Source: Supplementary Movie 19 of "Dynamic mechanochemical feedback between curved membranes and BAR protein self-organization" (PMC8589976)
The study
The authors make cell-free supported lipid bilayers on a stretchable PDMS sheet, create membrane protrusions of different shapes on them, add purified human Amphiphysin 1 and compare the images with a physical model.

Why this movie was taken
It is the case where protrusions are made osmotically rather than by stretch and release. The bilayer is put in diluted (hypo-osmotic) medium, which forms shallow, pressurized spherical caps; Amphiphysin is then micro-injected above it. Left: lipid channel (rhodamine-labelled lipid). Right: Amphiphysin channel (Alexa Fluor 488). The grid-patterned hexagon holds fluid bilayer inside; outside it is a lipid monolayer. Non-fused liposomes can also look bright in the lipid channel. Insets (green, magenta) magnify the boxed regions. Spinning disk confocal, focused slightly above the bilayer. The printed clock runs from 0 to 283 s over 149 frames (about 1.9 s apart). Scale bar 5 µm. The Amphiphysin concentration and exact injection time are not stated for this movie.

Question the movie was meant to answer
Does the protein bind the caps, and does their shape or number change over time, or not?

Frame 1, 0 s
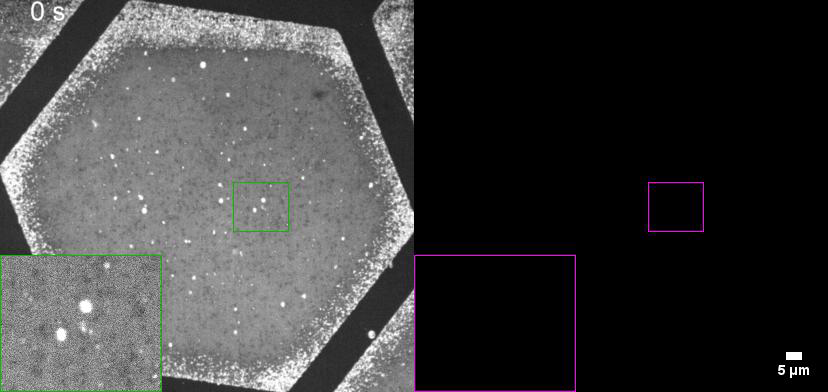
A fluid lipid bilayer lies on a PDMS sheet, confined to a hexagon by the surrounding lipid monolayer. In diluted medium, the solution trapped beneath the bilayer is more concentrated than the bath, so water enters and pushes the membrane up where it is weakly held. The result should be shallow caps whose curvature is set by pressure, membrane tension and adhesion to the support. The rhodamine-lipid signal is fairly even across the hexagon, as expected of a continuous bilayer, with scattered bright spots, including two prominent ones in the inset. Many of these are probably caps, but non-fused liposomes can look alike, and the dense grainy rim is probably lipid deposits or liposomes.

Amphiphysin is a crescent-shaped dimer whose BAR domain binds anionic membrane through its concave face, helped by inserting N-terminal helices. In other work it senses curvature at low coverage and, at higher coverage, assembles into scaffolds that form tubes. Here it meets caps that are only gently curved and held taut by pressure, which should resist being pulled into tubes.

No Amphiphysin signal is detectable yet on caps or flat bilayer, so this is the membrane's state before visible binding: the protrusions were made by osmosis, without evident help from protein.

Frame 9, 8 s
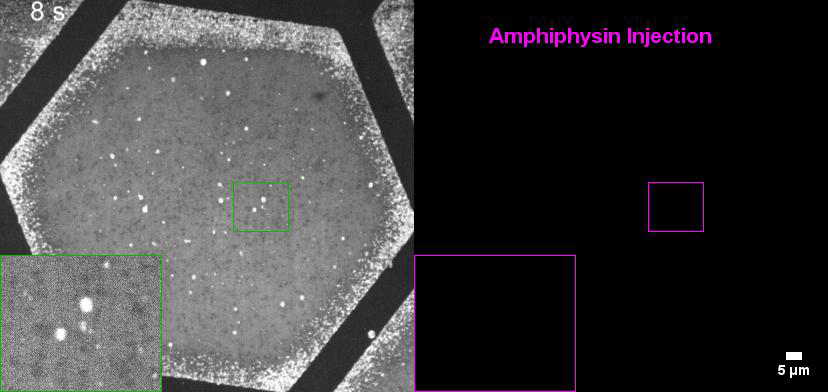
The caps hold steady up to the moment the protein is added: the on-screen label marks Amphiphysin injection at 8 s. The two bright structures in the inset keep their positions and apparent sizes, and the larger spots elsewhere on the bilayer persist. Water influx has therefore probably already come close to balance with membrane tension and adhesion, giving a short but useful baseline without protein. A few small lipid spots jiggle, and one near the hexagon's upper-left side looks elongated at some moments and compact at others, so these may be loosely attached liposomes or short tubes rather than anchored caps.

Amphiphysin is still undetectable on caps and flat bilayer alike. That does not yet speak to its affinity for shallow curvature, because the injected protein must first flow and diffuse down to the membrane and build up enough coverage to show at this display scale.

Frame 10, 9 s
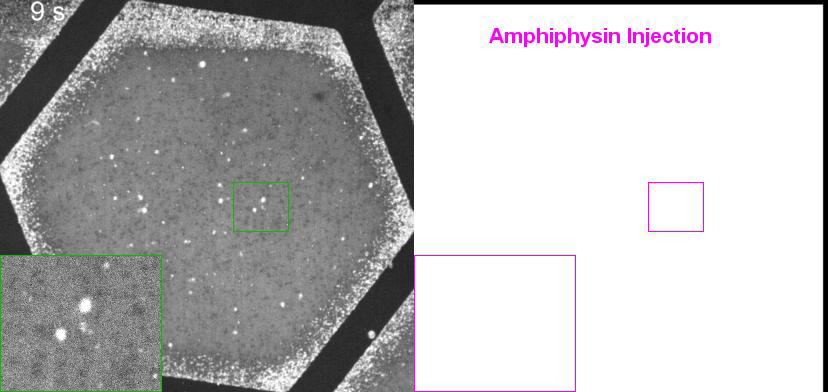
Amphiphysin injection has begun, but its protein is not yet recognizable on the membrane. Within one frame the protein channel goes from undetectable to saturated everywhere, over the caps, the flat bilayer and the dark grid bars alike, with no trace of the membrane pattern. Binding would have to build up on lipid, so this is not binding. It could be a plume of unbound protein, but stray light entering during the injection is at least as likely: in another movie of this study (Supplementary Movie 9) a similar featureless flash comes first, falls to near dark, and only then does protein haze rise. Any protein already bound is hidden by the saturation.

The membrane barely responds yet. Both bright structures in the inset stay in place at nearly the same size, so the start of injection neither collapses nor detaches them. A few small spots elsewhere look fainter or smeared, probably because flow tugs loosely attached liposomes or short tubes. That change is too brief to attribute to Amphiphysin reshaping the membrane.

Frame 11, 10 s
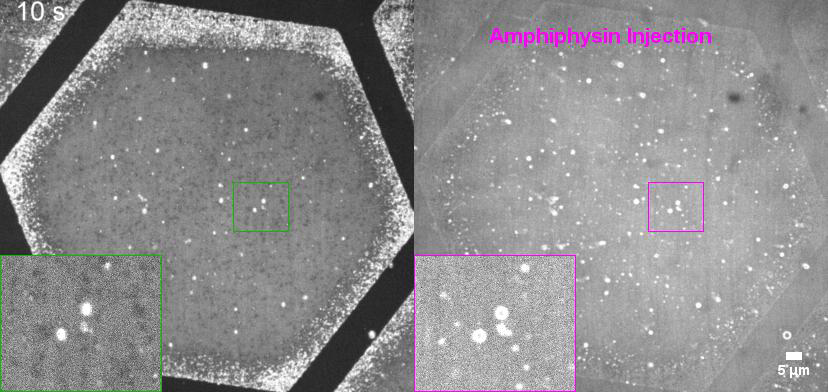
Amphiphysin is already bound to the raised membrane: within about a second or two of the injection flash, its signal resolves into discrete spots, many matching lipid structures. Both prominent structures in the inset carry it, each with a slightly darker centre, as expected if protein coats the surface of a hollow bulge. A round structure on a grid bar is also ringed, so liposomes bind too and a ring alone does not identify a cap. The small object between the pair is faint in lipid yet strongly decorated, which could reflect preference for tighter curvature, but saturated spots rule out comparing densities.

Diffuse signal persists even over the bars, so it is unbound protein or leftover stray light, and binding to flat bilayer cannot yet be judged.

The prominent structures keep their lipid outlines, but one of them has begun to slide toward the small bulge while the other stays put, probably pushed by the injection flow. That one is therefore not rigidly fixed to the support. Smeared protein spots elsewhere are probably mobile liposomes or tubes.

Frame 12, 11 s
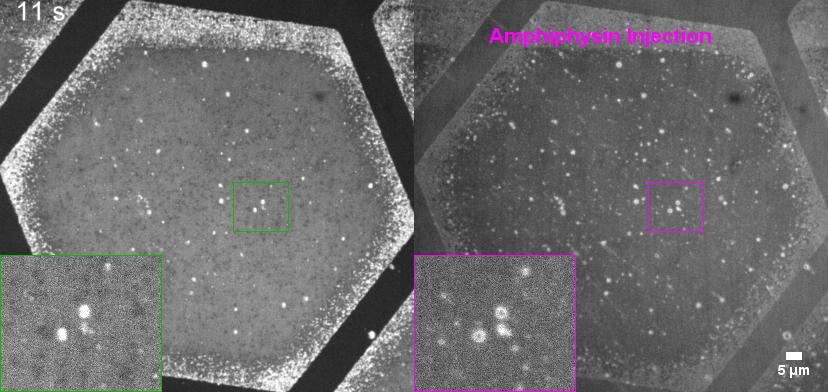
The diffuse signal clears while bound Amphiphysin stays on the membrane. The haze drops sharply within about a second and the decorated spots remain, as expected if the flash was not protein on lipid; whether it was a diluting bolus or stray light is still open.

With less haze, both prominent inset structures show clear rings with darker centres, so the protein coats the surface of hollow bulges. One of them has now moved about 0.65 µm toward the small bulge, shrinking the gap between the pair from about 4.1 to 3.5 µm, while its partner has not moved. Flow probably pushed it, so it may be a bud or liposome held at a point, or a cap that can slide.

Other bodies hold less firmly: two bright lipid bodies in the bilayer disappear, together with their protein, probably torn off by flow. Left of the inset, two compact bodies that hardly moved before injection have opened into a beaded chain, probably linked liposomes or a flexible tube. The timing fits flow or protein, and this frame cannot separate them.

The flat bilayer is no brighter than the grid bars, hinting at little binding there, though the focal plane sits slightly above it.

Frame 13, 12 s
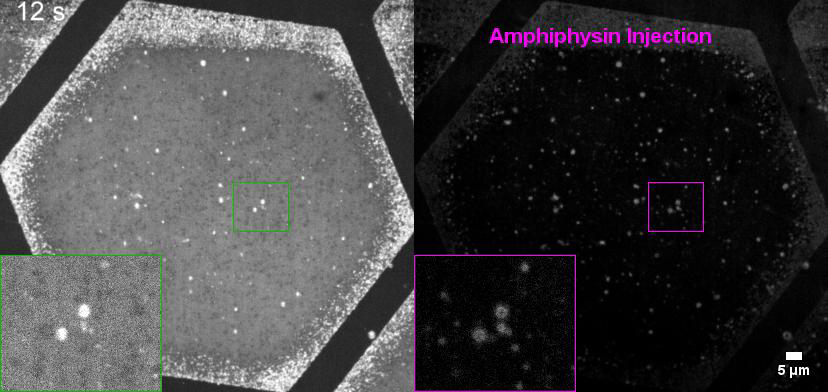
Amphiphysin is held on the raised membrane even as the signal around it nearly vanishes. The haze drops almost to black within about a second, while the same spots stay decorated, including both prominent inset structures and the small object between them. They dim about as much as their surroundings, so lost background probably explains most of the change rather than unbinding.

The flat bilayer and the bars are both near the bottom of the display here, so this frame cannot tell whether flat membrane carries protein. The lipid-rich rim keeps a weak signal, probably from protein on its deposits.

The inset structure that slid at 10–11 s has stopped, and both hold their lipid outlines and new spacing. Several bright lipid spots elsewhere shift in roughly the same direction, and the beaded chain compacts again. That fits loosely tethered liposomes or tubes swaying as injection flow changes, although bound protein could be loosening them too.

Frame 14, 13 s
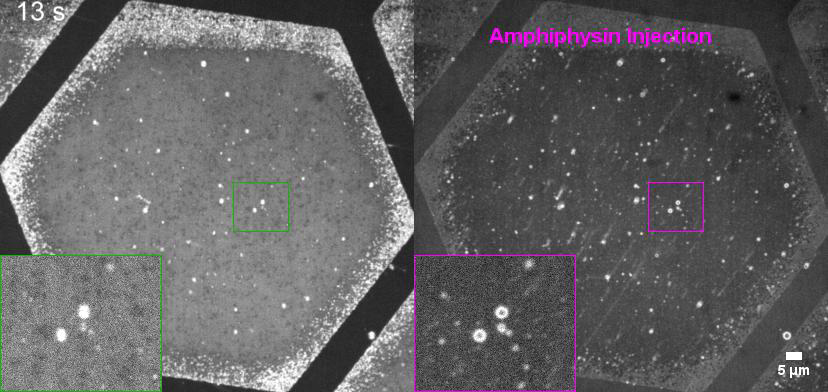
Coated membrane begins to be drawn out into strands. In the upper bilayer, a compact body that has been bright in lipid since the start and round in the protein channel until a second ago now appears in that channel as a strand roughly 15 µm long starting at the same place. Its lipid is still compact, probably because the lipid image was taken a moment earlier. A second body in the lower bilayer also becomes streaked. Faint parallel streaks across the field run the same way, so the injection flow is probably pulling. Whether bound Amphiphysin softens or curves the membrane so that it yields cannot be told here.

Diffuse signal also returns over membrane and grid bars alike, so fresh unbound Amphiphysin is probably sweeping in.

Protein on the two prominent inset structures appears as crisp, closed rings, supporting a coat around a hollow bulge. Their brightening cannot be read as pure binding while the background has risen too. Both keep their lipid outlines and positions while several spots elsewhere shift and the beaded chain opens out again, which separates firmly held bulges from loosely tethered membrane.

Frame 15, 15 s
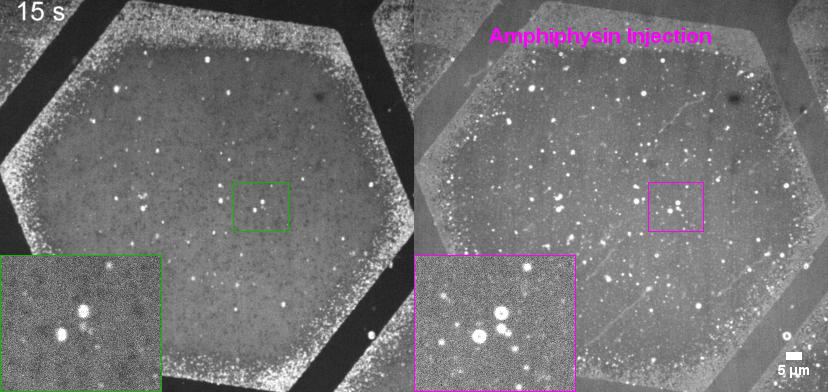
Some compact, Amphiphysin-coated bodies have turned into long threads. Three lipid bodies that kept their places through 13 s are gone within two seconds, and at two of these sites a protein-coated thread now starts; the upper one is roughly 20 µm long. The simplest reading is that a liposome, coiled tube or bud was pulled out into a thin membrane tube, whose lipid per length is too little to show against the bilayer. Flow along the streaks probably supplied the pull; Amphiphysin may have helped by favouring the cylindrical shape, but the two act together here. The third body vanishes in both channels and was probably swept off.

The diffuse signal and decorated spots brighten over the bars too, so much of the rise is unbound protein. The flat bilayer looks slightly brighter than the bars, a hint of weak binding that uneven illumination could also give. Some threads cross the bars, so those at least are not growing from the inset caps.

The two prominent inset structures keep their places and nearly the same lipid outlines. Their thicker protein rings could be added coat, but background and saturation could also explain this.

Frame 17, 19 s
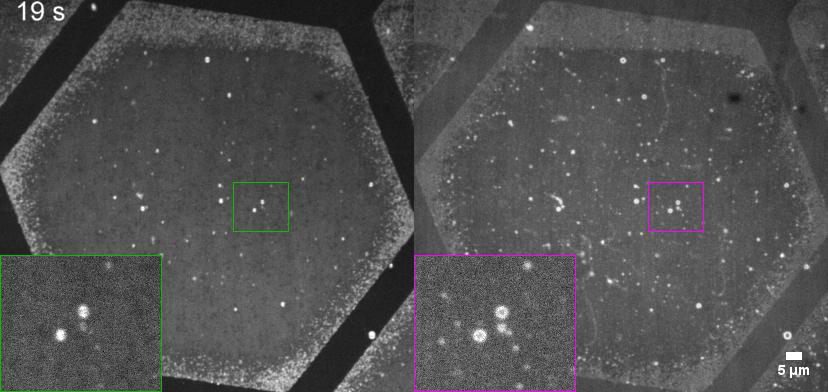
The Amphiphysin-coated threads behave as flexible membrane tubes tethered at one end. The thread in the upper bilayer keeps its lower end at the site of the compact body it replaced, while its free length swings from diagonal to nearly upright between 17 and 19 s. Changing injection flow probably turned it, since a passing particle trail would not pivot about a fixed point. Left of the inset, the clustered spots draw out into a short curved strand still joined to a bright spot. Another lipid body in the upper-left bilayer that had held its place loses its lipid spot by 19 s. A brighter body nearby, which was not there before 15 s, drifts and is gone by 19 s, so it was probably a liposome carried past.

The inset caps keep their places and nearly their lipid outlines. Their protein rings thin and their centres reopen, so the thickening at 15 s was probably saturation and background rather than added coat. Lipid signal dims at the same time, so an illumination or focus change is likelier than Amphiphysin unbinding.

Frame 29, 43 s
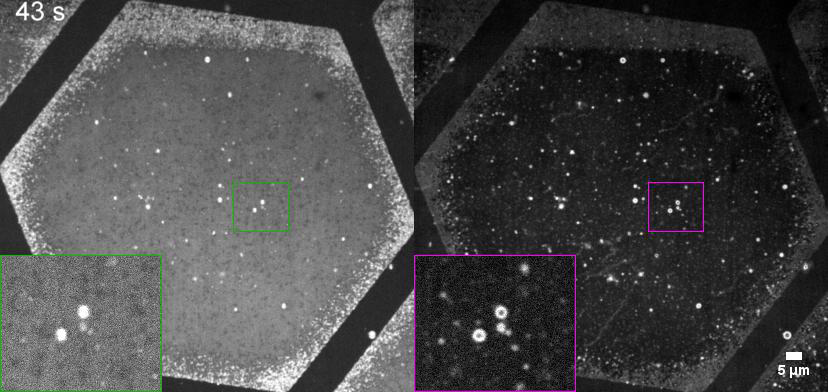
Amphiphysin stays on the membrane while the unbound pool rises and falls above it. The diffuse signal dips, recovers to a maximum near 29–31 s, then drops to its lowest of this interval by 43 s, over membrane and bars alike, probably as the injected protein mixes and drifts away. Both inset caps still carry sharp, hollow rings of nearly unchanged diameter, so their coat persists without much haze. Several weaker protein spots around them also hold position, probably small anchored protrusions whose lipid signal is near background.

The flat bilayer stays slightly brighter than the bars although the haze has fallen several-fold. That would fit a little bound protein, but uneven illumination could give the same offset, so binding there remains unresolved.

The threads keep swinging without clear net growth: the upper one leans over diagonally again from about the same base, supporting a tethered tube. The loss of compact lipid bodies also stops, so the disruption was concentrated in the first seconds after injection.

The caps neither lengthen, merge nor vanish, so about 35 s of exposure has not visibly reshaped them. The overall rise in lipid signal is probably focus or illumination.

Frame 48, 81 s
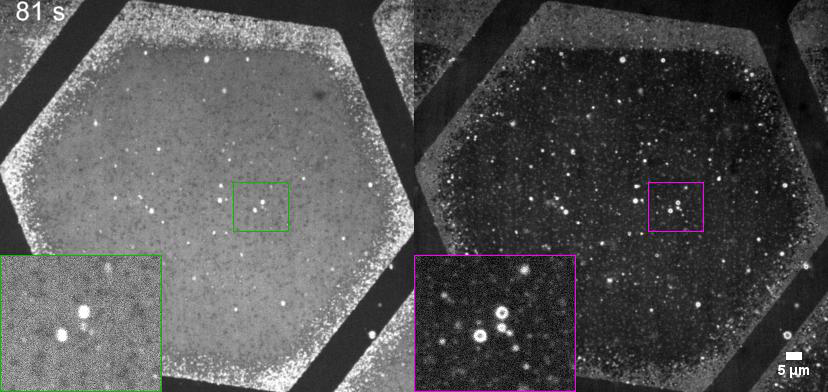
The Amphiphysin-coated caps stay stable while the floating membrane threads move and then drop out of view. Both inset structures keep their positions, their spacing and closed rings of nearly constant diameter, and the smaller decorated spots beside them persist. After more than 70 s with protein, none has visibly elongated, merged or collapsed, consistent with osmotic pressure and tension holding the caps against tubulation.

The upper thread swings from diagonal to nearly horizontal by 63 s, fades by 75 s and is no longer evident at 81 s. The flat bilayer's lipid is dimmest while this thread is clear and brightens as it fades, so focus probably rose above the membrane and returned. The tube may simply be out of focus, though detachment or retraction remains possible. The same shift can explain the rim's stronger protein signal, so it does not establish further binding. The beaded chain keeps rearranging, ending as a loose line of spots, as tethered membrane would.

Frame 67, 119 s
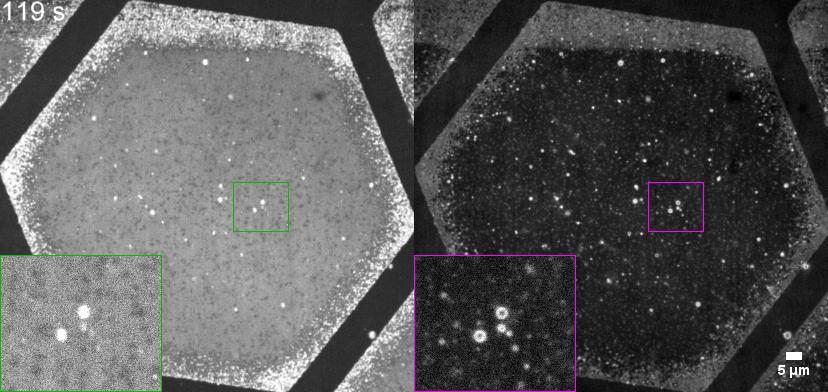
The caps show no reshaping after about 110 s with Amphiphysin. Both prominent inset structures keep their positions, spacing and hollow protein rings at nearly constant diameter. The small object between them also shows a ring with a darker centre, so it is probably a smaller coated bulge. No cap has lengthened into a tube, merged or disappeared, and their rings gain no lasting intensity, which suggests binding is near a plateau.

A decorated spot in the upper part of the inset instead blurs, sharpens near 107 s and blurs again while the rings beside it stay crisp. A focus drift of the whole field would blur both, so this object is probably a loosely tethered liposome or short tube swinging in height. The beaded chain keeps rearranging, and a spot farther up becomes a short strand, again without steady growth. The long upper thread has not reappeared, so detachment or retraction is somewhat likelier, though it could still float above the focal plane.

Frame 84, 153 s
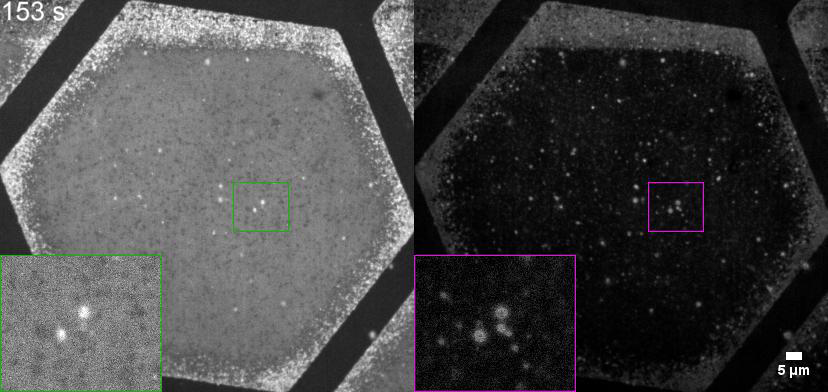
The coated caps still hold their shape after about 145 s with Amphiphysin, while signal fades in both channels. The two prominent inset structures keep their positions, spacing and ring diameter, and the smaller coated bulge stays between them. None lengthens into a tube, merges or disappears, as would be expected if pressure and tension balance any bending by the protein.

The protein rings dim steadily and soften from about 131 s onward, their dark centres filling in, and the lipid of the same caps and of the flat bilayer dims too. Loss of Amphiphysin alone would spare the lipid signal, and bleaching alone would not blur the rings, so focus drift is the likeliest main cause. Some bleaching or unbinding into a thinner unbound pool cannot be excluded. The caps' smaller lipid spots are therefore not evidence of shrinkage.

Left of the inset, the beaded chain keeps rearranging and its bright lower spot blurs and fades from view, while other isolated lipid spots vanish or appear. These are probably tethered liposomes or tubes moving through the focal plane, rather than caps collapsing or forming.

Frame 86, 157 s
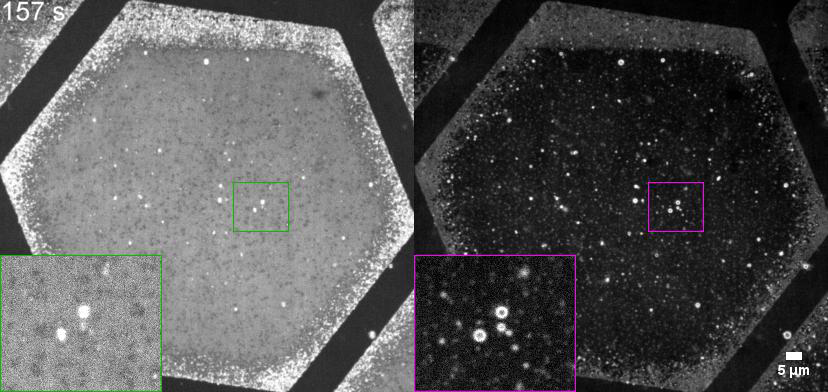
The coated caps kept their Amphiphysin all along: by 157 s their signal rebounds to about the level of 80 s ago, and the two prominent inset structures again show sharp, closed rings with dark centres. Spots across the whole bilayer sharpen at once and cap lipid brightens too, while the grid bars gain far less than the rings and the rim hardly changes. A fresh wave of protein should have raised the haze over the bars as much as elsewhere, so restored focus is the likeliest cause; bleaching or unbinding would not reverse this way.

Back in focus, the caps have the same positions and spacing and nearly the same ring diameter, and the smaller coated bulge between them is again ringed. Nearly 150 s with Amphiphysin has produced no visible tubes from them, no merging and no collapse. The loosely tethered object in the upper inset reappears in both channels, as do lipid spots elsewhere, so these are probably returning to view rather than newly formed.

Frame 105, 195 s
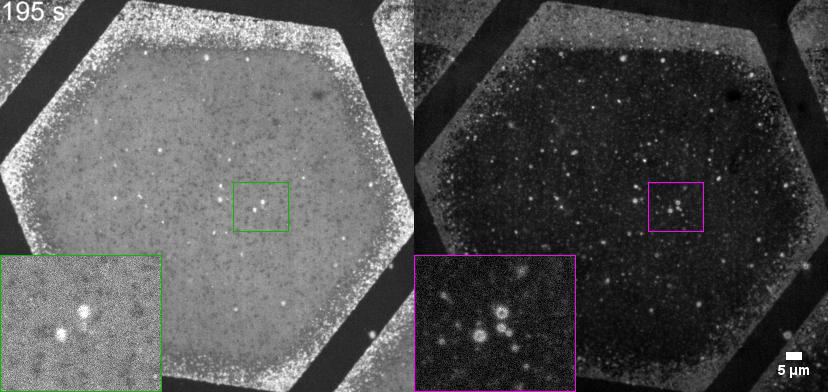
The caps still hold their shape after nearly 190 s with Amphiphysin. The two prominent inset structures and the smaller bulge between them keep their spacing, and their protein rings keep nearly the same diameter, with no visible tubes, merging or collapse. The rings dim and soften gradually from about 169 s, while cap lipid weakens clearly only by 195 s. Saturated lipid could hide an earlier loss, so renewed focus drift is the likeliest cause, with bleaching or slow unbinding possible.

Binding to flat membrane stays unresolved. A patch dark in lipid is also dark in the protein channel, but it has been darker than even the lipid-free bars since protein first arrived, so something shadowing or excluding light there is likelier than missing bound protein.

The loose object in the upper inset keeps wandering, then returns near its earlier place at 195 s, as a tether allows. Farther up, a body carrying both lipid and protein comes into focus by 169 s, shifts by 175 s and fades by 183 s. A body has stood at this site since the start and has wandered within a few micrometres of it, so it is probably a tethered liposome moving through the focal plane rather than a cap that collapsed.

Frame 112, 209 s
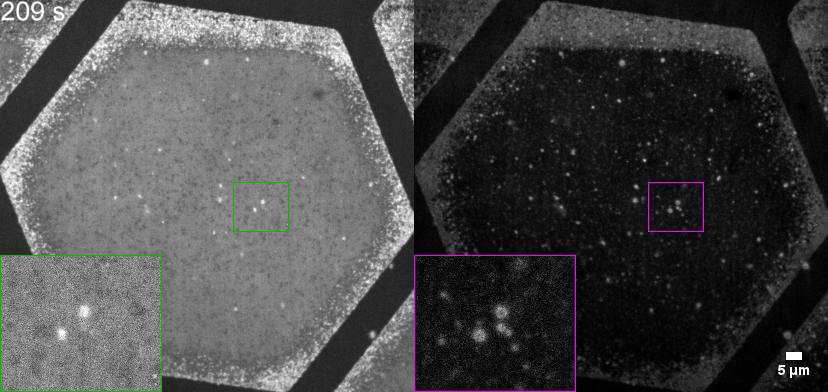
The caps remain unreshaped after about 200 s with Amphiphysin, so this interval adds duration rather than a new event. The two prominent inset structures keep their spacing and protein rings of nearly constant diameter. The smaller bulge and the tiny decorated spot touching it also stay distinct, without merging even at contact, as expected if each is anchored separately to the bilayer.

Protein and lipid signals both fade slowly, and the rings soften by 209 s. The flat bilayer's lipid dims along with the caps, so slight focus drift or bleaching explains this better than Amphiphysin leaving or caps shrinking, though slow unbinding could be hidden beneath it.

The loose object in the upper inset brightens at 199 s, nearly vanishes by 203 s and returns faintly, while the rings nearby stay clear. That fits tethered membrane bobbing through the focal plane. Left of the inset, the beaded chain shifts again and ends partly as a short blurred strand, without sustained growth.

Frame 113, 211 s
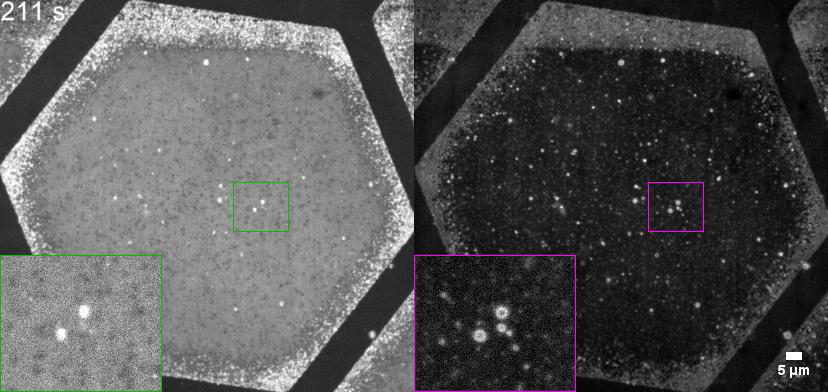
The coated caps still carry most of the Amphiphysin that seemed to fade by 209 s. Within about two seconds, the two prominent inset structures again show bright, closed rings with darker centres, and the smaller bulge between them and its tiny neighbour become distinct. Decorated spots sharpen across the whole bilayer and cap lipid brightens too, while the grid bars stay dark. A new wave of protein would not be expected to raise the lipid signal, so this is probably a second refocusing like that at 157 s, and focus drift explains much of the fading since 169 s. The rebound is only partial, though: the rings regain about half of what they had lost since 157 s and are less crisp. Incomplete refocusing, bleaching or some unbinding could account for the rest.

The caps keep their positions, spacing and nearly the same ring diameter, so a little over 200 s with Amphiphysin has still produced no visible tubes from them, merging or collapse. Lipid spots that brighten elsewhere, including one near the hexagon's upper-left side, are probably returning to focus rather than newly formed caps.

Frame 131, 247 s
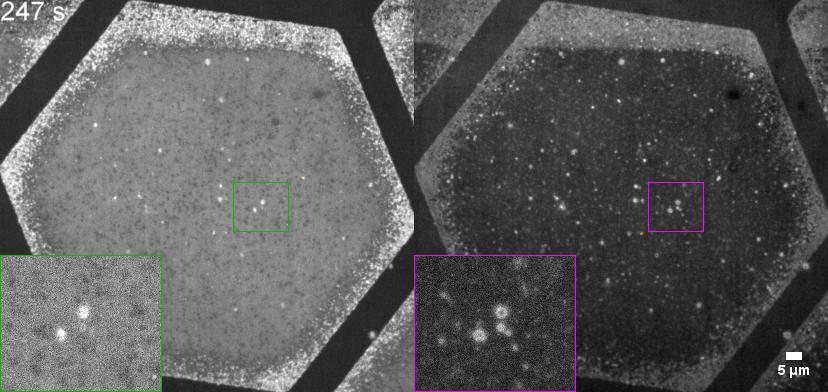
Unbound Amphiphysin, or some other diffuse light, builds up gently over the field, with the steepest part between about 223 and 231 s, while the coated caps stay as they were. The grid bars brighten almost exactly as much as the flat bilayer, and even the lipid-sparse dark patch brightens with them. Protein settling on flat membrane should have widened the gap between bilayer and bars, and it hardly does, so this rise is haze above the surface rather than new binding. Bilayer lipid does not brighten with it and slowly dims, so refocusing is an unlikely cause too. A late pulse of injected protein mixing back over the bilayer would fit, as would a change in background light.

The prominent inset caps and the smaller bulge keep their spacing and nearly the same ring diameter, without visible tubes or merging after almost 240 s with protein. Their softer rings probably reflect focus drift and a brighter background rather than unbinding. The loose inset object, the beaded chain and the upper-left spot still wander without growing, as tethered membrane would.

